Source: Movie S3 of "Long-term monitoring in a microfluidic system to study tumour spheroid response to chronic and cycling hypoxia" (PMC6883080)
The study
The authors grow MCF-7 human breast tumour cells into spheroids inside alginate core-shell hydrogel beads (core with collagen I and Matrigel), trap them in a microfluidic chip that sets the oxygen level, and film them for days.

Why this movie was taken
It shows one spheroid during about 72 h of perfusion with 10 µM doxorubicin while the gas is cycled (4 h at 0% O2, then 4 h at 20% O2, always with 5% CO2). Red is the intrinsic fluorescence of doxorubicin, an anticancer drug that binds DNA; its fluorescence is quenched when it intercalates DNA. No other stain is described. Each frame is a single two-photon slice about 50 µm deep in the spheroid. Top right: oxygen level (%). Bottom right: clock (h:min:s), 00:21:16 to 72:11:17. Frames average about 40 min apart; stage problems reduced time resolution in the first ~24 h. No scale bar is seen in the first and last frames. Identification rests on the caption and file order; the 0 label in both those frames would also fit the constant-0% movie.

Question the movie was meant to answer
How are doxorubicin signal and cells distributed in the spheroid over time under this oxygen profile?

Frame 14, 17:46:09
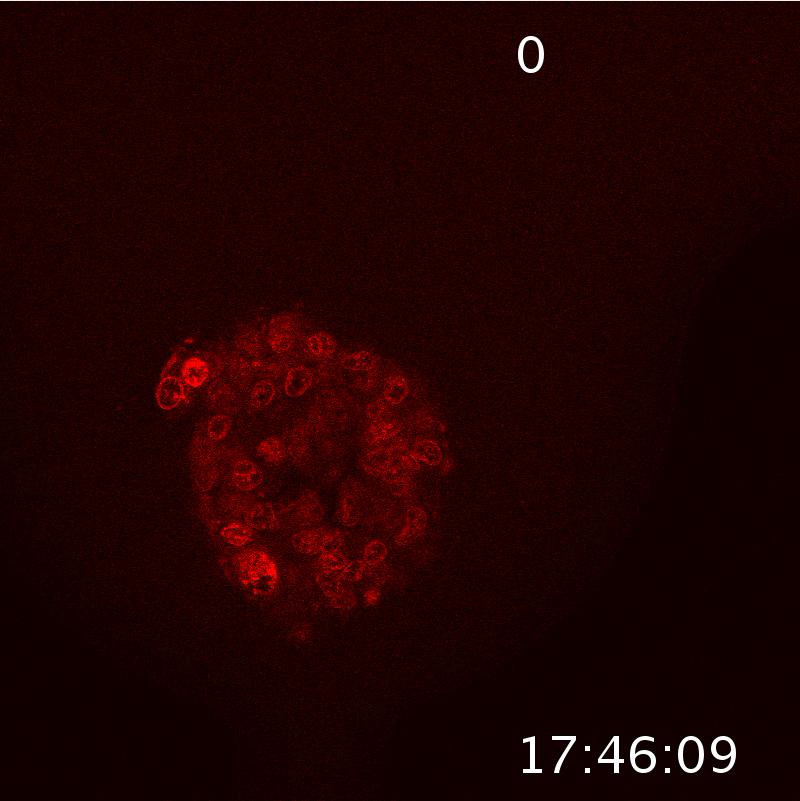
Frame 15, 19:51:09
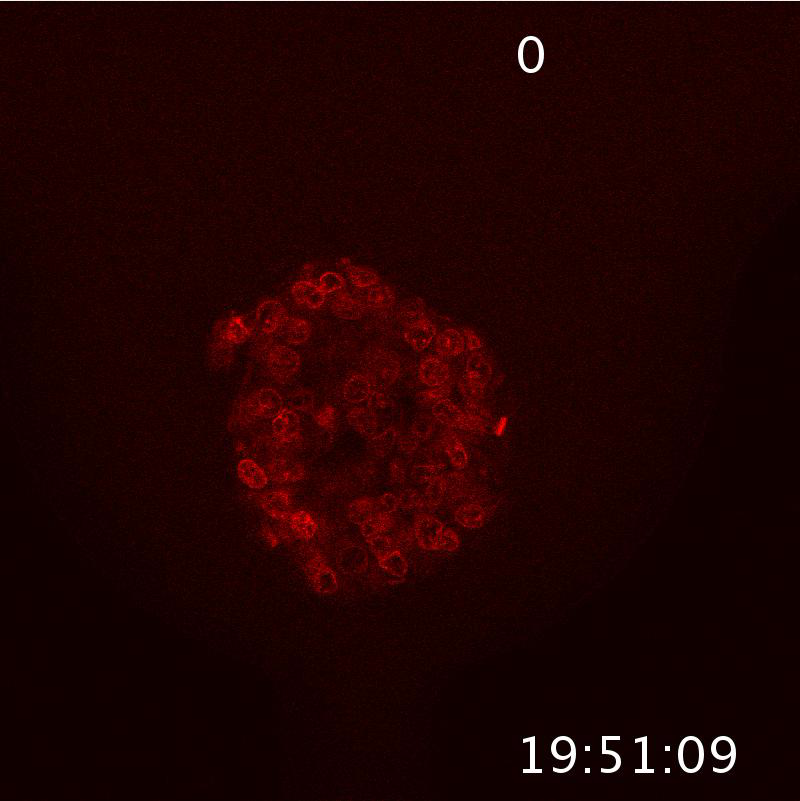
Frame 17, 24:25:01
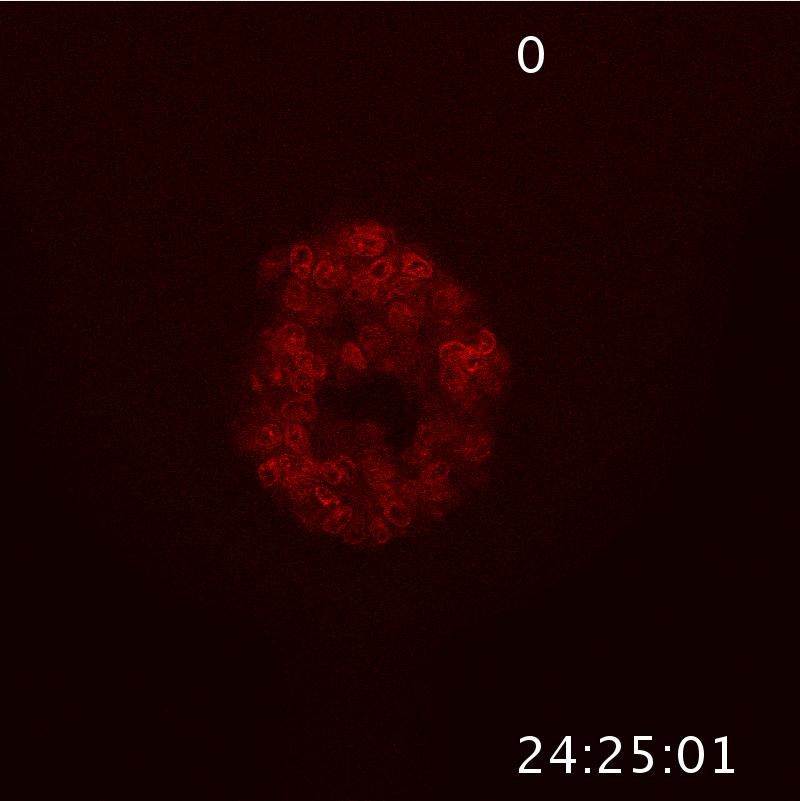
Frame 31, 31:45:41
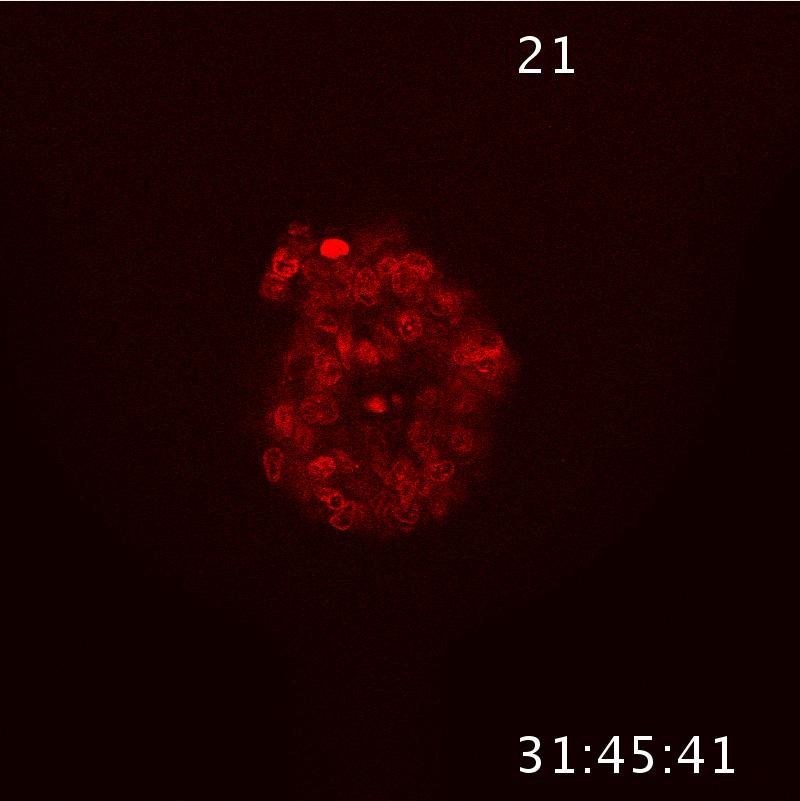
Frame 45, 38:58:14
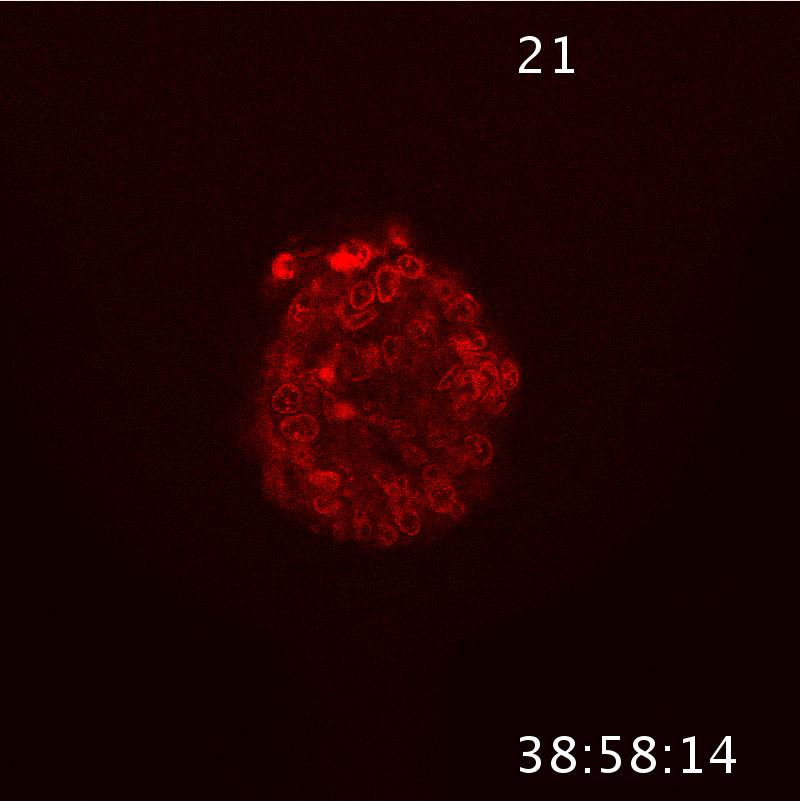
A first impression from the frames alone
The spheroid breathes with oxygen, swelling at 0% and shrinking at 21%. Seen: the section grows in the 0% phases and shrinks after the label returns to 21%, repeatedly from about 16 h. Notes give 12-17% area swings around 30 h, and recognisable cells move apart and together by matching amounts, so this is not only an outline or brightness effect. The summary says a drug-free cycling spheroid of the study also does it and the constant-oxygen spheroids show little or no 8 h rhythm. Inference: reversible cell swelling, probably from ATP shortage slowing ion pumping. Lactate or osmolyte build-up, a pH change or altered cortical tension could also do it. The background describes only drug and cell distribution, so this looks like an unplanned physiological readout.

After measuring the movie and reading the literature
Tumour ball swells without oxygen, shrinks with it
A small ball of breast cancer cells widens each time oxygen is removed and narrows each time it returns, which is real but is already the headline result of the source paper.

The observation is right. In this one MCF-7 spheroid the section widened in 7 of 7 counted 0% oxygen phases and narrowed in 7 of 8 21% phases, with rises of 5-33% and falls of 2-16%. The exception is the sparsely sampled stretch at 15-16 h. After 24 h the best-fitting period is 8 h, that of the gas cycle. Shrinking is less steady than swelling: 36 of 47 steps went down during 21%, against 50 of 51 going up during 0%, because the section often starts regrowing late in the 21% phase.

Because the drug brightens the spheroid, an outline could mislead. I therefore measured how texture spreads inside an eroded inner mask. It agreed with the gas label in 12 of 12 phases, and individual nuclei close up and separate again. The inner movement follows the outline (r 0.74) but with a slope of 0.57, so the reader's "matching amounts" holds only roughly. The trap around the spheroid does not change width.

The controls behave. Drug-free cycling spheroids show the effect in 4 of 4 in S1 and clearly in 2 of 3 in S2. The constant 0% and 20% spheroids drift slowly but follow the gas timetable only at chance, 4 and 7 of 12 pseudo-phases.

The interpretation is partly supported. Cell swelling is the best reading, but chiefly from the paper's own experiments: membrane-stained cells enlarge faster at 0% with no gaps opening, and the beads and gas pressure do not follow the cycle. This movie shows mainly nuclei in one plane, so it cannot separate swelling from loosening, nor show volume. The energy-shortage mechanism is untested both here and in the paper, which lists it with pH and water channels.

The reader's belief that this is an unplanned readout is wrong. It is in the abstract, in Fig 2 and Fig 3, and plotted for this very experiment in Fig 4g.

One leftover is an apparent fading of the swing, from about 16% to 3%. It is significant with only one of three thresholds, comes from one spheroid and has no matched drug-free series; Fig S3 reports the drug enlarging the swelling over 40 h. Measuring volume per cycle in the authors' z-stacks, with and without drug over 72 h, would settle it.

Verdict: real, controlled, and already published in the source paper.

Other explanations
1. Slice or focus shifting with gas (about 0.05). For: one slice, and some cells come and go. Against: nuclei remain in view while spacing changes; transmitted-light areas show it too. Per-slice z test not possible.
2. Chip or gel flexing with gas switching (about 0.03). Against: trap neck width unchanged here, 156 v 155 px; beads flat and pressure uncorrelated in Fig S2. No cell-free bead in this movie.
3. Brightness-driven segmentation (under 0.02). Against: outline-free flow agrees in 12 of 12 phases.
4. Cells loosening rather than swelling (about 0.1). For: dye here marks mainly nuclei, so this movie cannot separate the two. Against: no gaps in membrane-stained cells.
5. Doxorubicin toxicity swelling. May explain slow growth, but not the rhythm: drug-free S1 and S2 spheroids show it.

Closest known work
PMC6883080 (opened, the source paper): same phenomenon, cells, chip, drug and explanation; it reports group averages, I add internal spacing for one spheroid. Nothing of substance is left as new. PMC9876349 (opened, selected passages): melanoma spheroids after de- and re-oxygenation; concerns growth and necrotic core movement, and the passages seen do not describe hour-scale reversible swelling. PMC4970491 (abstract opening only, not opened): oxygen sensitivity of the sodium-potassium pump; mechanism lead, not spheroids.

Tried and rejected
Brightness artefact: rejected by outline-free flow and by further thresholds. Drift or growth: rejected by the 8 h fit and constant-gas controls. Chip flexing: trap neck unchanged. Frames before 09:33 not usable (dark spheroid). Fading swing: not robust to threshold. Six searches for an independent report of cyclic spheroid swelling found only the source paper; openly licensed titles and abstracts only.

